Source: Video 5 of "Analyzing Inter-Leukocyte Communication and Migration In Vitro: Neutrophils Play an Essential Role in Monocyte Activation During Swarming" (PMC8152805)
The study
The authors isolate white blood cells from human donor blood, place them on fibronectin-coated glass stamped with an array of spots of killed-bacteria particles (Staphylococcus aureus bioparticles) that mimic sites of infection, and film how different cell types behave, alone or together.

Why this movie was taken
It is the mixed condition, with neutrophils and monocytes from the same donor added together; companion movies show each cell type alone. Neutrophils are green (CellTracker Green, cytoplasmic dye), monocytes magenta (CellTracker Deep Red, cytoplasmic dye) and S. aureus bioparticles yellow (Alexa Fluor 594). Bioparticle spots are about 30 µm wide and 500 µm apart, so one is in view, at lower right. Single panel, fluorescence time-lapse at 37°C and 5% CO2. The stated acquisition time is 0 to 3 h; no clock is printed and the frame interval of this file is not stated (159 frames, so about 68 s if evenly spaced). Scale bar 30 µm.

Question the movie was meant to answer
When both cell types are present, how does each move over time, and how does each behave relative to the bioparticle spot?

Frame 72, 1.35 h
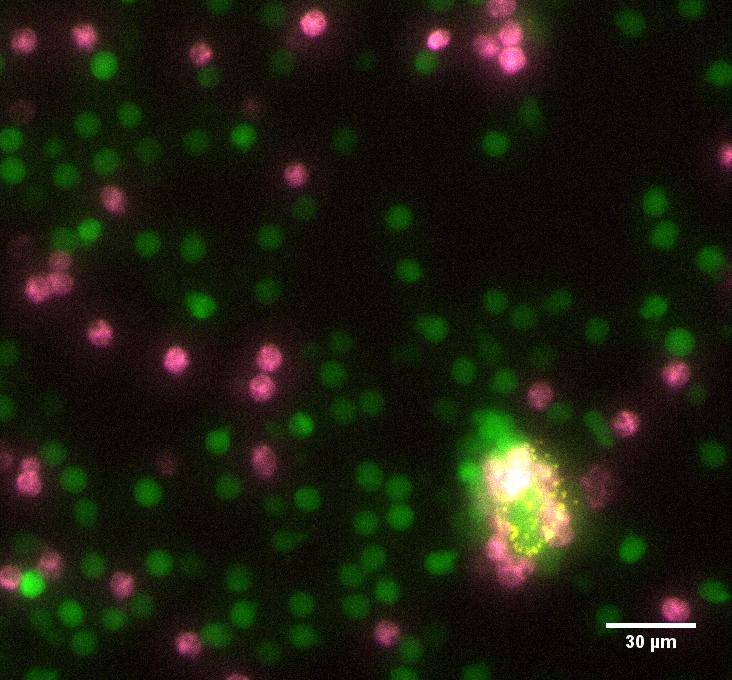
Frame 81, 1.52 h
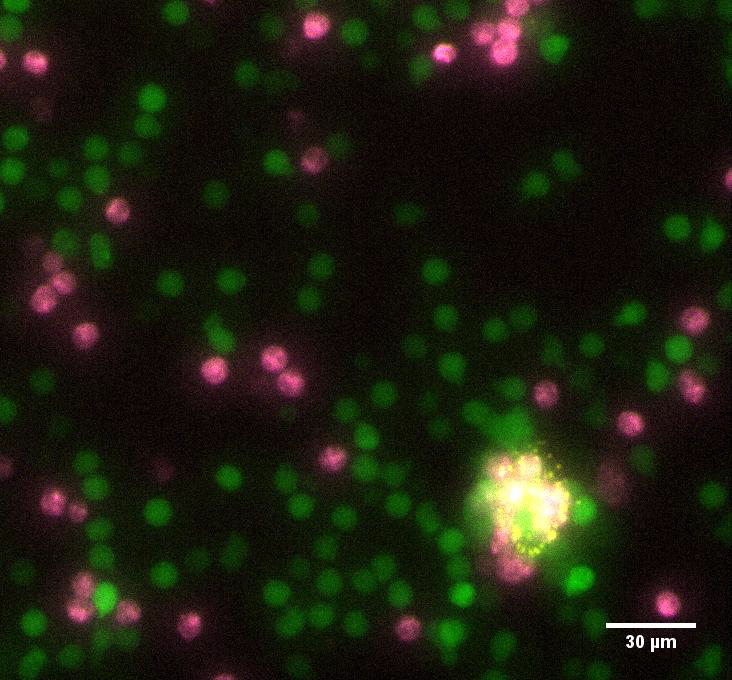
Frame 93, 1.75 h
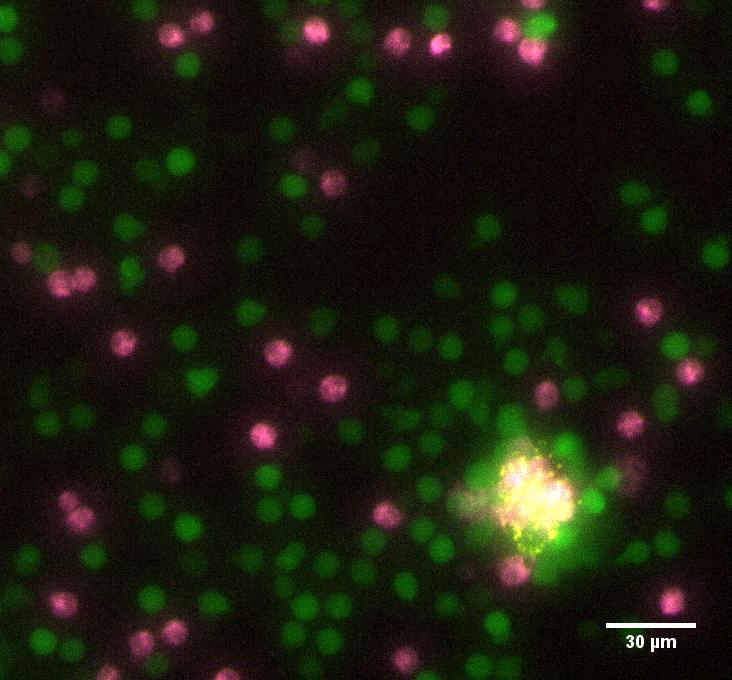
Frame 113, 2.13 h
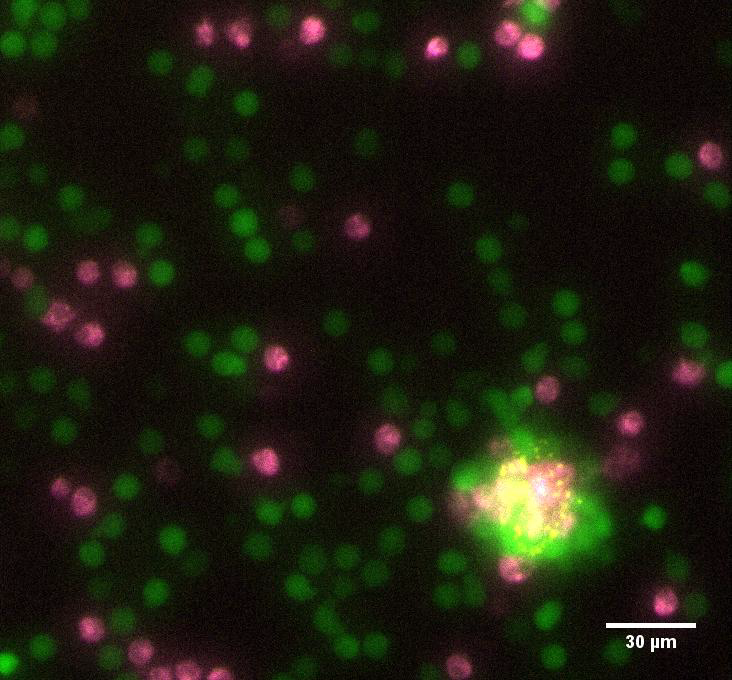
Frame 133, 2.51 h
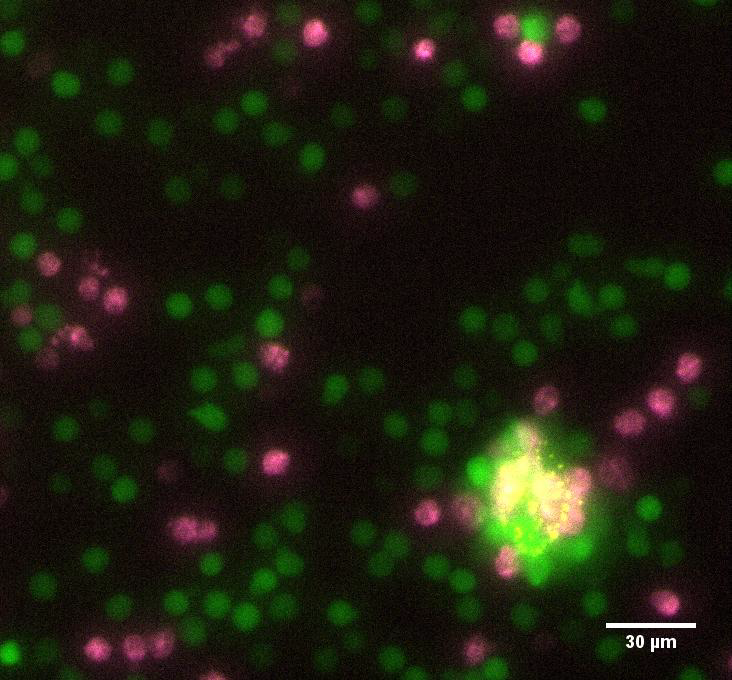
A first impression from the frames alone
Late monocytes stop at the rim as the neutrophil collar closes, so the collar may act as a barrier. Seen: before about 1.35 h, monocytes that reach the patch move in among the particles and stack there. As the neutrophil collar thickens and nearly closes (about 1.4-1.8 h), entry almost stops although monocytes keep approaching. Later arrivals mostly stay at the edge: one joins the left margin near 2.0 h, and another waits at the left from about 2.4 h, then slides around to the lower-left rim without being seen to enter. A lower-rim monocyte also stays peripheral for over an hour. Inference: neutrophils may first help attract monocytes and later exclude them, physically, by covering the particles, or by altering the attractant. This two-phase role is not in the background. Alternatives are weaker attractant, monocyte exhaustion or fewer responsive cells nearby.

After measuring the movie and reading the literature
Late monocytes gather at a filled particle patch
In one filmed patch, monocytes pile up until about 1.4 hours and later ones mostly gather at the edge as neutrophils surround it, but only two late arrivals could be followed and one of them still moved in, so a neutrophil barrier is not shown.

The cause cannot be tested with these files: it needs many mixed spots and timed neutrophil removal, and there is one mixed in vitro movie with two followable late arrivals.

What is seen: monocytes stop accumulating inside the patch at about the time neutrophils surround it. Monocyte dye within 12 µm of the centre climbs until about 1.4 h, levels at about 12 cell-equivalents and later declines slightly, while dye in the surrounding rings rises after about 2 h. The neutrophil ring closes between about 1.2 and 1.7 h, by a score that halo inflates. Of five early monocytes tracked in from beyond 30 µm, three went within about 10 µm of the centre and two stopped farther out.

The first reader's details need correcting. Of the two late arrivals, one moved from about 24 to 16 µm and merged with the central mass near 2 h, perhaps through a gap between neutrophils. The other stayed outside to the end. A monocyte was parked on the lower rim by 0.66 h, before the ring closed, with no neutrophil seen between it and the particles, although the automatic score disagrees there. Some late rim signal may be core cells spreading outward.

In the monocyte-only movie, three of three monocytes that reach the patch stay at its edge to 3 h, with most of the patch bare. That single spot shows that rim-parking does not require neutrophils. Its patch never fills, so saturation cannot explain its halt, and outer dye creeps up slightly after 1.5 h.

I favour a plainer account, as inference: the small patch fills, monocytes adhere at the first edge they meet, and recruitment fades. Mean inward drift near the patch goes from about 0.5 µm/min to zero, but errors overlap, distant cells sometimes drift inward too, and outer rim dye still rises, so fading recruitment is only suggestive. Partial obstruction by neutrophils remains possible.

The source paper already plots the plateau of monocyte area (Fig. 3C), shows monocytes around a neutrophil cluster in mouse skin (Fig. 4A), and writes that recruitment halts when the site is sealed and that monocytes join along the exterior. What appears to be another mixed spot shows monocytes intermingled at 2 and 3 h, against strict exclusion. What is left is a coincidence in time in one spot, which the paper does not analyse and my searches did not find in print.

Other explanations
1. Neutrophil collar as a physical barrier (about 20%). For: coincident timing; one of 2 late arrivals stayed out. Against: rim-parking before closure and without neutrophils, 3 of 3; one of 2 late arrivals moved inward. That sector scored 97-100% green, but the score is an upper bound and in frames 105-108 the cell may have passed through a gap between two green cells, so this does not show crossing of a closed collar.
2. Weaker or altered attractant, or tired monocytes, as the main cause (about 18%). For: drift and speed fall (0.99 to 0.47 µm/min near the patch; far cells 0.81 to 0.53), and the paper reports vesicle-induced activation falling by 3 h. Against: wide errors; late rim gain.
3. Fewer monocytes nearby (about 4%). For: the 28-60 µm count falls from 7.7 to 3.0 at 1.4-2.0 h. Against: it recovers to 5.4-5.9 without core refilling.
4. Imaging artefact (about 3%). Stacking, halo and saturation could hide single entries or entry balanced by exit. Drift and dye loss were corrected.

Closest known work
Nearest opened: PMC8152805 (source). Same: assay, plateau of monocyte area, monocytes at the swarm exterior, sealing idea. What is left as new: only the coincidence, in one spot, of collar closure with the end of core filling.
PMC12456410 (opened by search terms): neutrophil-rich areas of mouse TB lesions are spatially segregated from CD4 T cells. Differs: T cells, days to weeks, fixed tissue.
Seen only as abstract or listing, not opened: PMC10777075 (late phases of in vitro swarms); PMC8648768 (swarm self-limitation commentary, listing a paper on macrophages cloaking lesions from neutrophils).
Five searches gave no paper showing a neutrophil collar blocking monocytes on particle spots.

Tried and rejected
Thresholded monocyte area saturates in the core after about 1 h, so integrated dye normalised to isolated cells was used. Automatic tracks missed the visible 1.95 h left arrival because its track starts at r 24, so the tracked list is incomplete and is not a full count. Automatic identities inside the core are unreliable. Angular collar cover is inflated by halo: it scores the lower sector 54-76% green at 0.61-0.76 h where no neutrophil is seen by eye, so it was kept only as an upper bound. A per-cell test of entry versus cover is impossible with two late arrivals.

